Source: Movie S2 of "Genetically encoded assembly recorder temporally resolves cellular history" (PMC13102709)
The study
The authors design proteins that assemble into particles inside living cells, intended to store a cell's history as fluorescent layers. To assign times to layers, they need to know how particle size relates to time.

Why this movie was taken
It illustrates their single-particle tracking. The cells are human HEK293, most likely the clonal line with doxycycline-inducible GEMINI; cells are not labelled in the frame seen. Imaging is wide-field epifluorescence at 37 °C, over about 48 h according to the text. After a title card, the left panel shows fluorescent particles (white on black), with a particle number (such as #11) and a clock that matches hours:minutes. The red outline is presumably the boundary found by the tracking software. The right panel plots that particle's projected area ("Crystal Area", pixels) against elapsed minutes. Several numbered particles are probably shown in turn, the clock restarting for each. The fluorophore, frame interval and scale are not given.

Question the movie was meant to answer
How does the projected size of an individual particle behave over time, and can software follow it?

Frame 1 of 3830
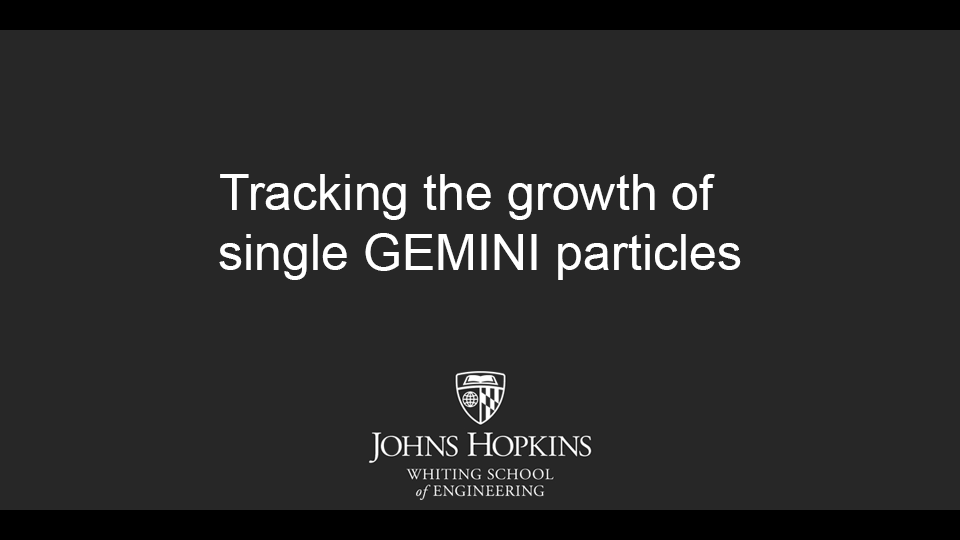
The system is a human HEK293 cell turned into its own recorder. Once expression is switched on, probably by doxycycline in this line, ribosomes make designed GEMINI subunits that bind one another in the cytoplasm and build a particle. In other self-assembling proteins, a particle must first nucleate, which needs enough free subunit, and it then grows as new subunits dock on its surface. If GEMINI behaves this way and bound subunits stay put, the interior holds older material and the rim newer, so a change in the fluorescent subunits being made would be kept as a layer, much like a tree ring.

Reading such a layer as a time requires knowing how fast the particle enlarges. That rate should depend on the supply of new subunits, set by synthesis, degradation and dilution as the cell grows and divides, and on the surface available for docking. The experiment follows individual particles and measures projected area. Under steady supply to a compact particle, volume might rise steadily while area gains slow; supply that runs down would also flatten the curve.

No cell or particle is visible yet: the frame is a title card announcing growth tracking, so the particles' starting state is still unknown.

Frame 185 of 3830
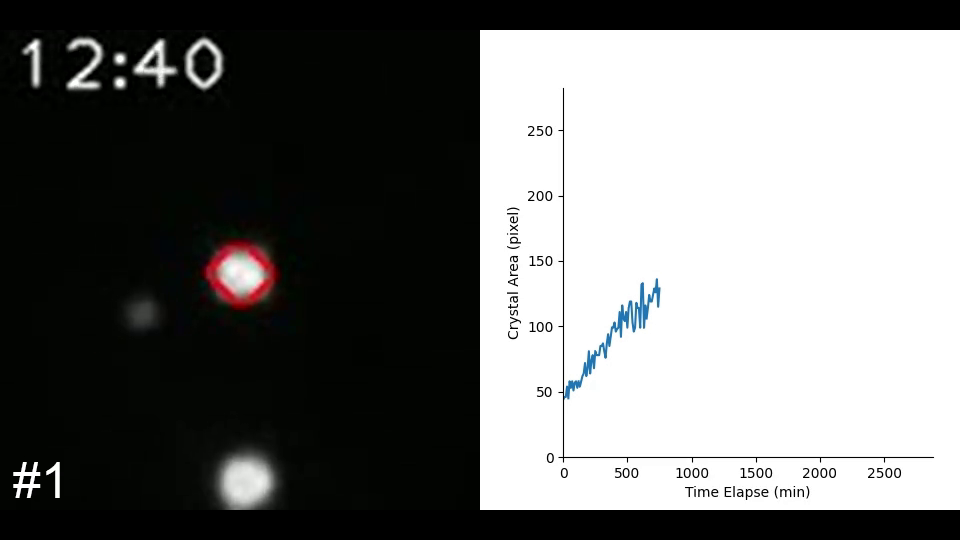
The cell is adding GEMINI protein to an assembly that had already nucleated: particle #1 is present as a small spot at 0:00, so its birth precedes the clock. The plotted area stays near 50–60 pixels for about two hours, climbs to about 100 by roughly 400 min, then rises more slowly to about 130 by 12:40. The outline drawn on the particle encloses only about half the plotted area at first and catches up by about 9 hours, so the early curve may not describe the particle shown. If the particle is compact, the plotted volume gain is fastest between about 2 and 7 h and then eases by roughly a third; whether subunit supply really changed is unclear.

The early haze is no longer visible. Free subunits may have been drawn into particles, but display rescaling to a much brighter particle could do the same. Brief dips of 20–30 pixels recover quickly, probably reflecting focus, tumbling or thresholding rather than disassembly. Neighbouring particles change position relative to #1, suggesting that cells or particles move while the software follows it.

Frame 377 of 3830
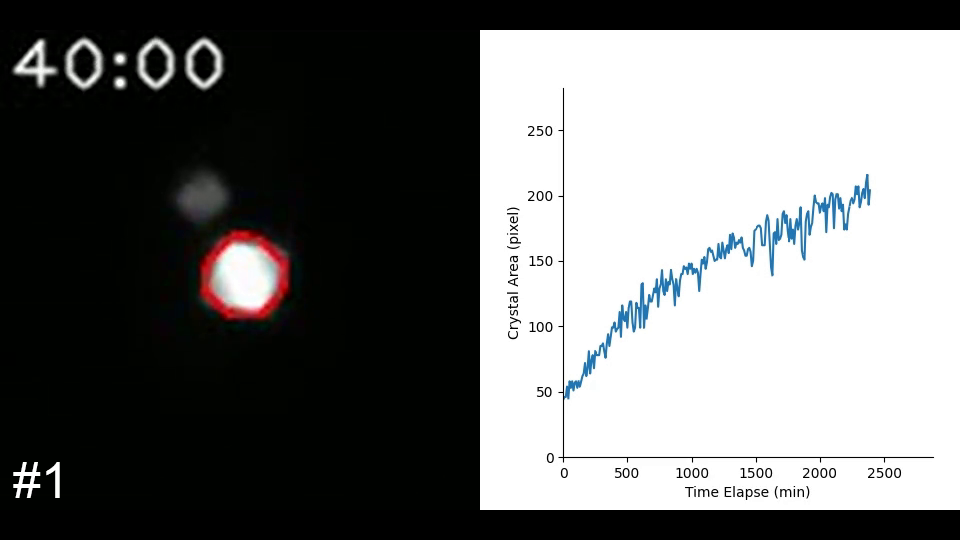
Particle #1 keeps gaining protein, but the movie gives two answers about how fast. The plotted area rises from about 130 to 205 pixels over 27 hours, which for a compact particle means adding volume at roughly 60% of the earlier average. The outline drawn on the particle grows more, from about the same starting area to roughly 250, and would imply almost the same volume gain as before. The curve and the outlined particle therefore disagree, and the curve may come from another particle or another segmentation. If the outline is right, subunit supply has been sustained; a fall in supply cannot be read from this plot alone.

The particle's outline alternates between angular and rounder, and a bright neighbour is a clear diamond at 17:30. Flat faces suggest subunits packing into an ordered, crystal-like lattice. A tumbling faceted body would also change its projected area, although the curve's brief dips to 140–150 pixels are not matched by the outline. A dim particle remains close by in the later hours, perhaps sharing the same cell.

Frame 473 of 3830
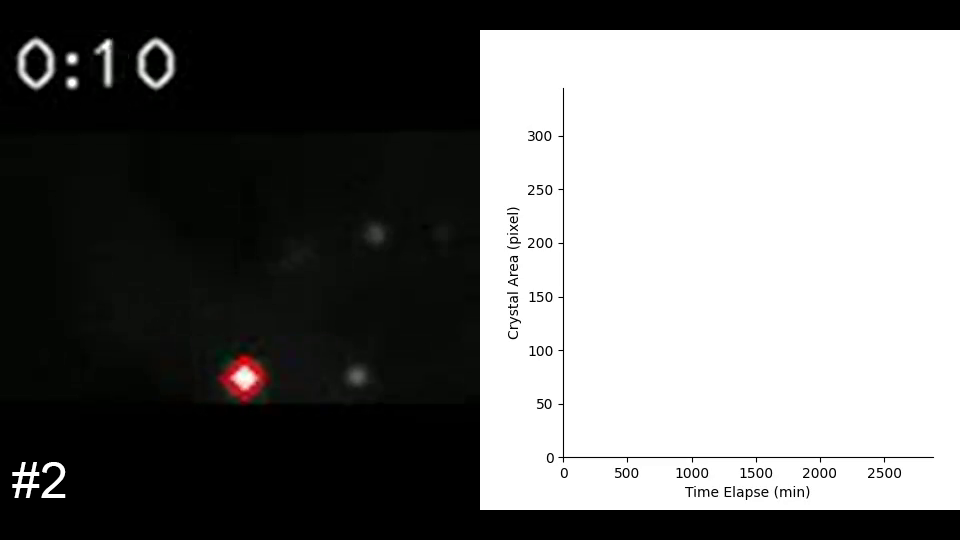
Particle #1 holds its protein to the end of its track, probably with some net gain. Its plotted area drops from about 210 to 150 pixels near 42 h, then returns to 210–225 by 46:40. The particle on view does not shrink: at 41:50 and 42:50 it is sharp, and its outline stays close to 250 pixels in area, reaching about 260–280 by the end. The dip therefore belongs to the curve and not to the particle shown, and it gives no evidence of disassembly. It also confirms that the curve beside #1 is not a faithful record of the outlined particle. The dim neighbour shifts around #1 yet stays close, consistent with a shared cell but not proof of it.

Particle #2, the next one followed, has likewise already nucleated at 0:10, amid faint haze and dimmer spots that may be free subunits and other assemblies. Its diamond outline could come from the pixel grid, so outlines this small are weak evidence of crystal faces. No growth is plotted yet.

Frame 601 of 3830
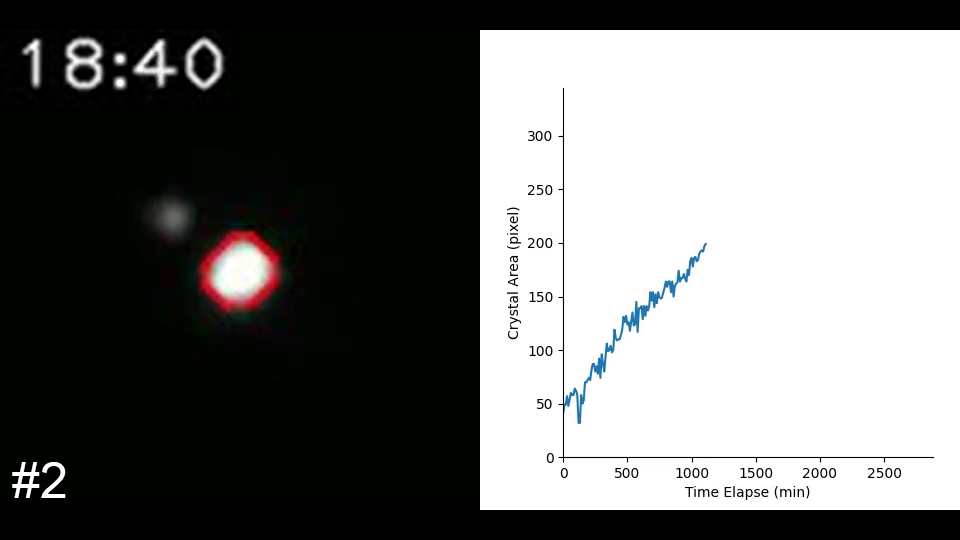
Particle #2 keeps incorporating GEMINI protein at a steady pace. Its area rises from about 50 to nearly 200 pixels in 18.5 hours. The area curve steepens less after about 10 hours, but for a compact particle the volume gain is similar before and after that point. A fairly steady subunit supply spread over an enlarging surface would explain this. Here the curve follows the drawn outline closely, so this is a firmer record than #1's.

The dip to about 30 pixels near 2 hours is probably a change of identity, not of size: at 2:10 the outline sits on the dim companion while a much brighter body, in #2's place, lies beside it, and by 3:10 it is back on the bright one. In the same frame haze fills a tapered cell around a darker oval, probably soluble GEMINI protein surrounding the nucleus. #2 and the dim companion both lie within that haze, so they probably share one cell. The companion stays close but much dimmer from 3:10, so #2 may be taking most of that cell's subunits, though defocus could also dim it. #2 looks elongated at 7:00, diamond-shaped at 12:50 and rounder at 18:40, consistent with a faceted body turning.

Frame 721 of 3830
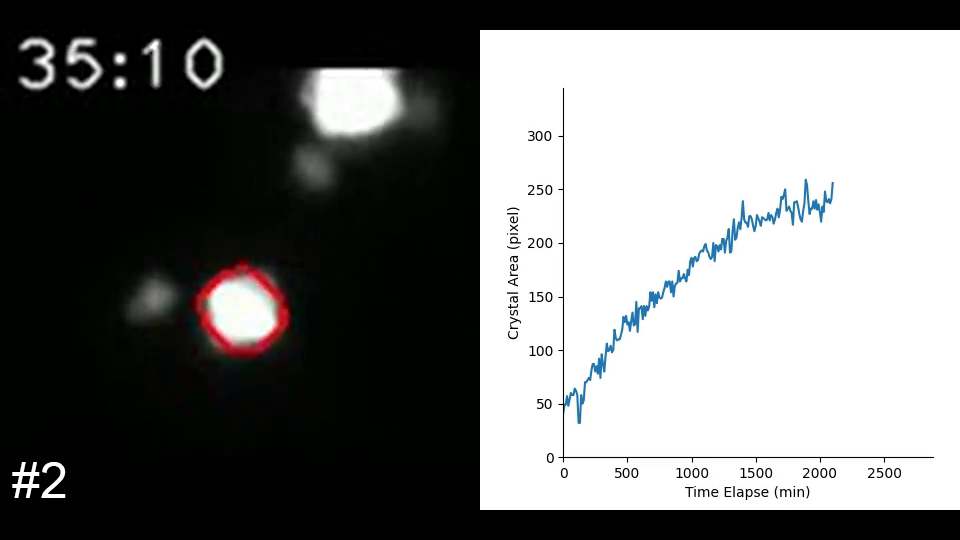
Particle #2 is still taking on GEMINI protein, but now at a falling rate, so the near-steady gain I inferred earlier does not last. Its area climbs from about 200 to 220 pixels by roughly 24 h, then drifts to about 240–250 by 35 h, with swings of 10–20 pixels that probably reflect turning, focus or thresholding. For a compact particle, volume gain after 24 h is only about a third of the earlier average. Subunit supply has probably dwindled, so size is a coarser clock for late layers.

A larger particle comes into view by about 28–29 h, after the slowing began, so its arrival is unlikely to be the cause. It moves past with dim companions, probably carried in another migrating cell. Its straight-sided, square outline at 32:20 is too large to be a pixel-grid artefact and strengthens the case for an ordered lattice; its one ragged side could reflect uneven growth or attached smaller assemblies.

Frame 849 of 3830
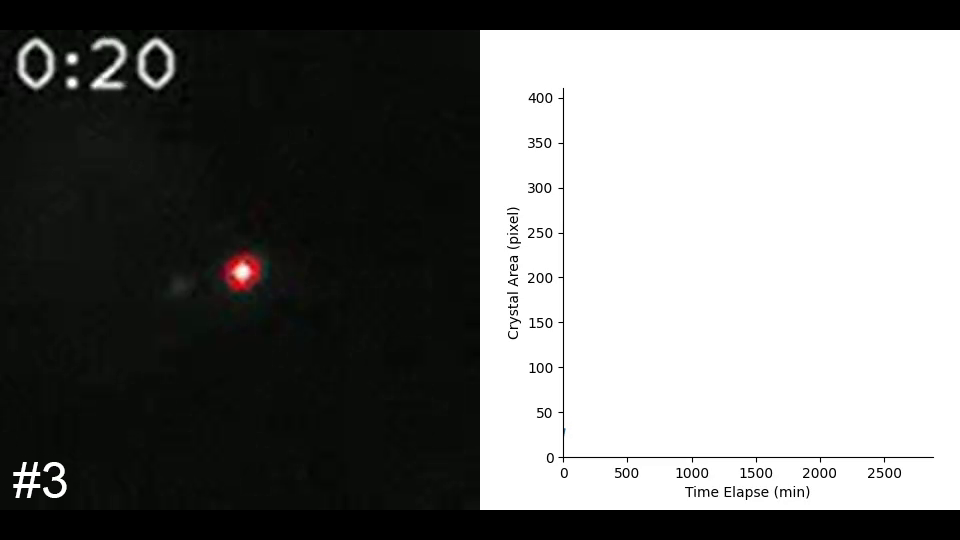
Particle #2 keeps its accumulated protein to the end of its track but adds little more. Its area centres near 250 pixels at 46:50, against about 240 at 35 h. For a compact particle, that is slower still than the preceding 11 hours, consistent with a dwindling subunit supply, although the gain is smaller than the scatter.

The scatter has widened to about 215–275 pixels. #2's outline changes from diamond to rounder to a tilted square, so a turning faceted body probably accounts for part of it; a cube's projected area can vary even more with orientation. At 43:00 a pale fringe of the particle lies outside the outline while the measured area is low, so thresholding contributes too. Late in the track, one area reading is therefore a poor clock.

The dim companion swings around to the other side of #2 yet stays close, while the large particle moves away, as expected if the pair still shares a cell. It remains dim, with no sign of catching up.

Particle #3 has also already nucleated at 0:20, at roughly 30 pixels, smaller than #2 when tracking began.

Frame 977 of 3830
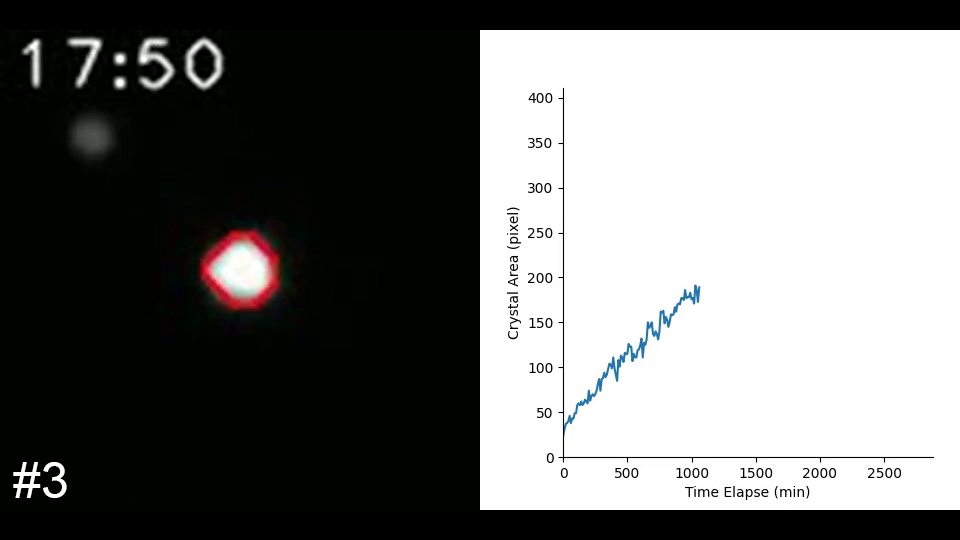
Particle #3 takes up GEMINI protein about as fast as #2 did, its area rising from about 30 to 185 pixels in under 18 hours. Area gain slows slightly, but for a compact particle the volume added in the first and second halves is similar. That again fits a fairly steady subunit supply spread over an enlarging surface. #3 has not visibly entered the slower phase seen later in #2. Its match to #2 suggests that a size-to-time calibration may carry over between at least some particles.

Dips of 10–25 pixels recover quickly, while the outline shifts between diamond and blunter, lopsided shapes, so turning or focus is more likely than loss of protein.

At 0:20 and 1:20 a faint patch of haze reaches #3 and includes the dim neighbour, which would fit a shared cell with some GEMINI protein still soluble. The neighbour then broadens to several times its initial area while staying faint and soft-edged. It has probably grown too, but defocus could broaden it. Its separation from #3 roughly triples, with returns in between, so the shared cell remains uncertain; one cell spreading or dividing, or separate cells, could do this.

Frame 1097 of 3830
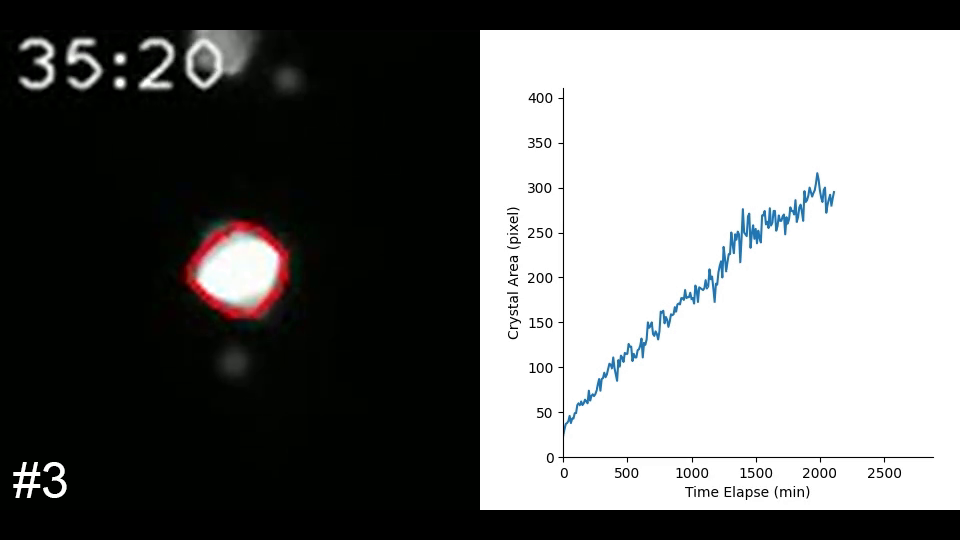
Particle #3 keeps taking on GEMINI protein, but unevenly. Its area rises from about 185 to 250 pixels between roughly 19 and 24 h, then only to about 290 by 35 h. For a compact particle, volume gain at least doubles during the steeper stretch and then falls to about 60–80% of the first 18 hours' rate. The higher area persists as the outline changes from rounded to diamond and back, so turning alone is an unlikely cause. A temporary rise in subunit supply could explain it, though brightening or refocusing could shift the threshold. The later slowing resembles #2, though milder, and again suggests dwindling supply.

A square particle, clear by 29:30, approaches #3 in width but is far dimmer. Its sharp edges argue against defocus and support an ordered lattice; it probably holds less fluorescent subunit per volume, so brightness cannot substitute for size. Dim particles come and go around #3, leaving cell boundaries unresolved.

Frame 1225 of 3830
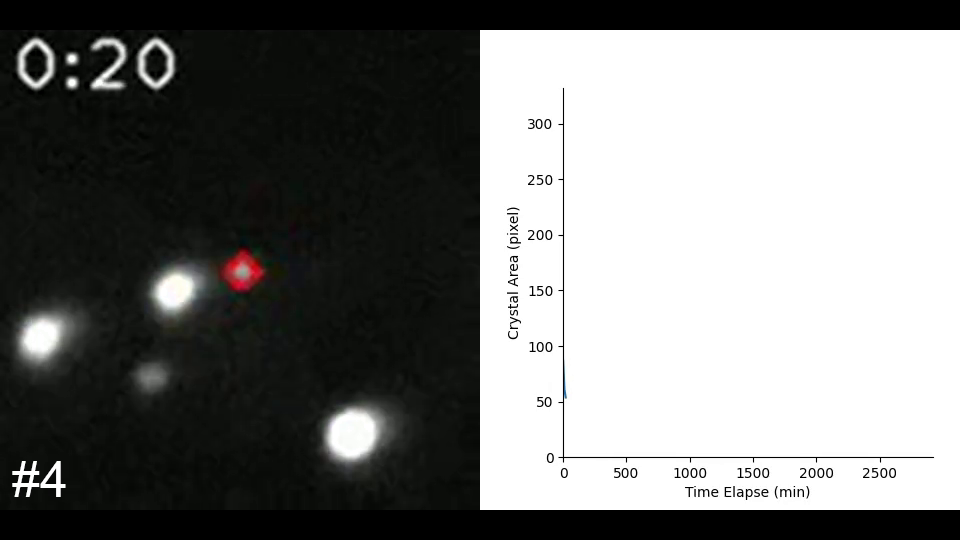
Particle #3 keeps its protein and still adds some, but ever more slowly: its area creeps from about 290 to 310–315 pixels between 35 and 47 h. For a compact particle, that is only about 30–40% of its first-18-hour volume gain. #2 and #3 therefore both slow late, consistent with dwindling subunit supply; #1's curve cannot be counted, since it did not follow the outlined particle. #3's late scatter, roughly 290–330 pixels, is proportionally narrower than #2's even as its outline alternates between angular and rounder. Its size may therefore be a less noisy late clock than #2's.

A dim companion shifts around #3 and by 47:00 almost touches it, without visible fusion. A shared cell is plausible but unproven.

Particle #4 has also already nucleated by 0:20, but is far dimmer and smaller than three of its neighbours. They may have nucleated earlier or drawn on more subunits, so size alone cannot give age across particles. #4's plotted area falls from about 90 to 55 pixels within minutes, more likely the outline settling than protein leaving.

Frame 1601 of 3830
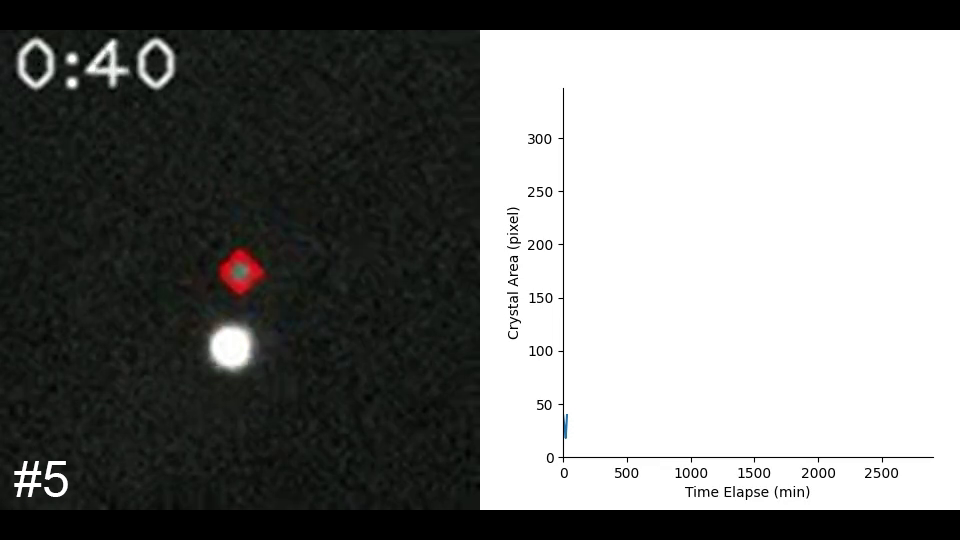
Particle #4 catches up despite its small, dim start, taking on GEMINI protein from about 40 pixels, once its outline settles, to 175 by 18 h and roughly 250 by 44 h. For a compact particle, volume gain starts slowly, steepens between about 9 and 18 h, falls to roughly two-thirds of the first-18-hour rate until about 31 h, and halves again by 44 h. Subunit supply probably rose early and then dwindled in stages, a late slowing like that of #2 and #3. The isolated spike near 7 h coincides with a bright neighbour pressing close, when the outline bulges to take in a dim lobe beside #4; it reverses at once, as does the dip to 150 pixels near 37 h, so both are probably tracking or focus faults.

By 44:10 #4's brightness is uneven, with a brighter patch near one edge. Uneven subunit incorporation or a tilted facet could cause this; it is not evidence of a time layer. A nearby blocky body shows an internal boundary, perhaps two abutting crystals or one irregular one.

Particle #5 has already nucleated by 0:40, at only 20–40 pixels, beside a far brighter neighbour.

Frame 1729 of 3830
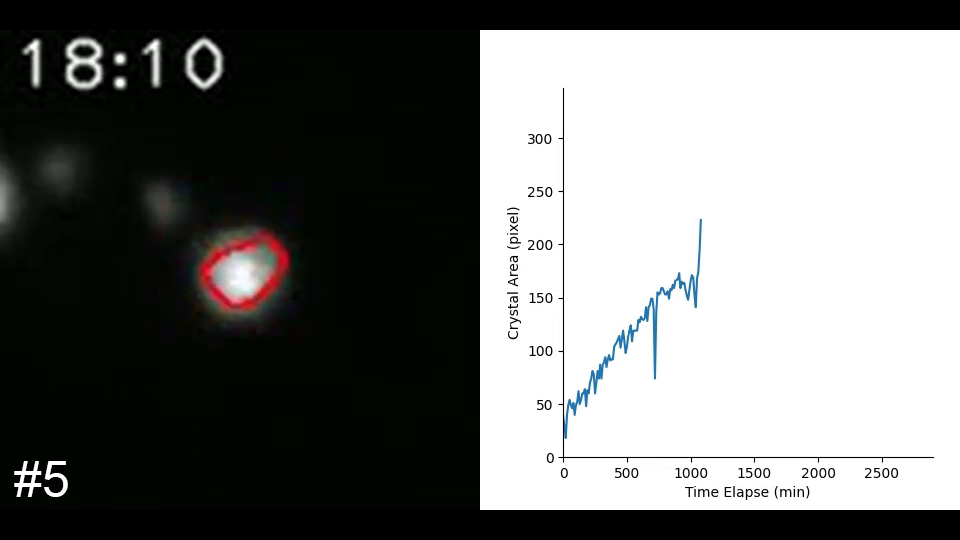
Particle #5 steadily takes on GEMINI protein for about 12 hours, its area climbing from about 50 pixels, once its outline settles, to 150. For a compact particle, volume gain is nearly constant over this stretch, then falls by about half as area reaches only 165–170 by 16 h. Subunit supply may be dwindling earlier than in #2 or #3, but this slow stretch is short and noisy.

The final leap from about 150 to over 200 pixels within an hour is too fast to be ordinary growth. At 18:10 #5 is surrounded by a soft halo, and the outline takes in a dim lobe on one side while cutting into the halo on the other, so defocus with a shifted threshold is the likeliest cause. The dim companion that touched #5 at 15:10 has by then swung round and stands clear on the other side, so it is probably not what was included. Fusion is not shown. The brief drop to 75 pixels near 12 h is probably a segmentation fault.

The bright neighbour moves away, so it may belong to another cell, and looks squarish by 9:20, again suggesting flat faces. Bright opposite corners within #5 at 12:20 are gone by 15:10, favouring orientation over a time layer.

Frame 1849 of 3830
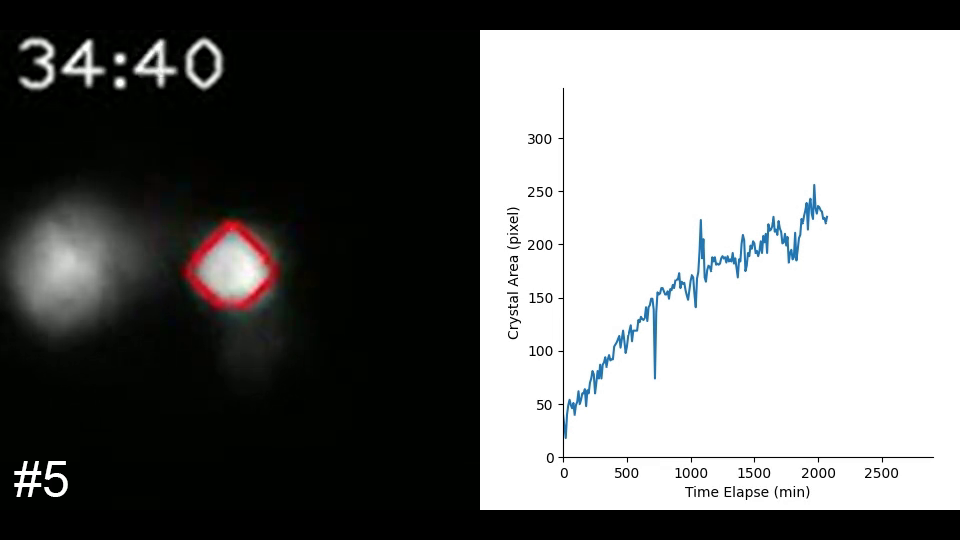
Particle #5 keeps taking on GEMINI protein, its area reaching about 225–240 pixels by 34:40. For a compact particle, volume gain since about 16 h is roughly half to 60% of the first 12 hours' rate, without clear further decline. It probably has a reduced but so far sustained subunit supply, unlike #4, which kept slowing. The leap at 18:10 reverses within about an hour, so it was not lasting growth or fusion. The dip near 30 h also recovers.

A dim, oblong assembly stays close as it swings from one side of #5 to the other, favouring a shared cell. The bright neighbour seems to have its own dim companion, so two cells may each hold one dominant assembly. That neighbour blurs at 30:50, is sharp again at 32:40 and is broad, dim and soft once more by 34:40, while #5 stays sharp. Because the blurring reverses, it has probably shifted in depth, perhaps as its cell rounded or lifted, rather than dissolved. #5's own companion is also blurred at 34:40, so the disturbance reaches beyond the neighbour.

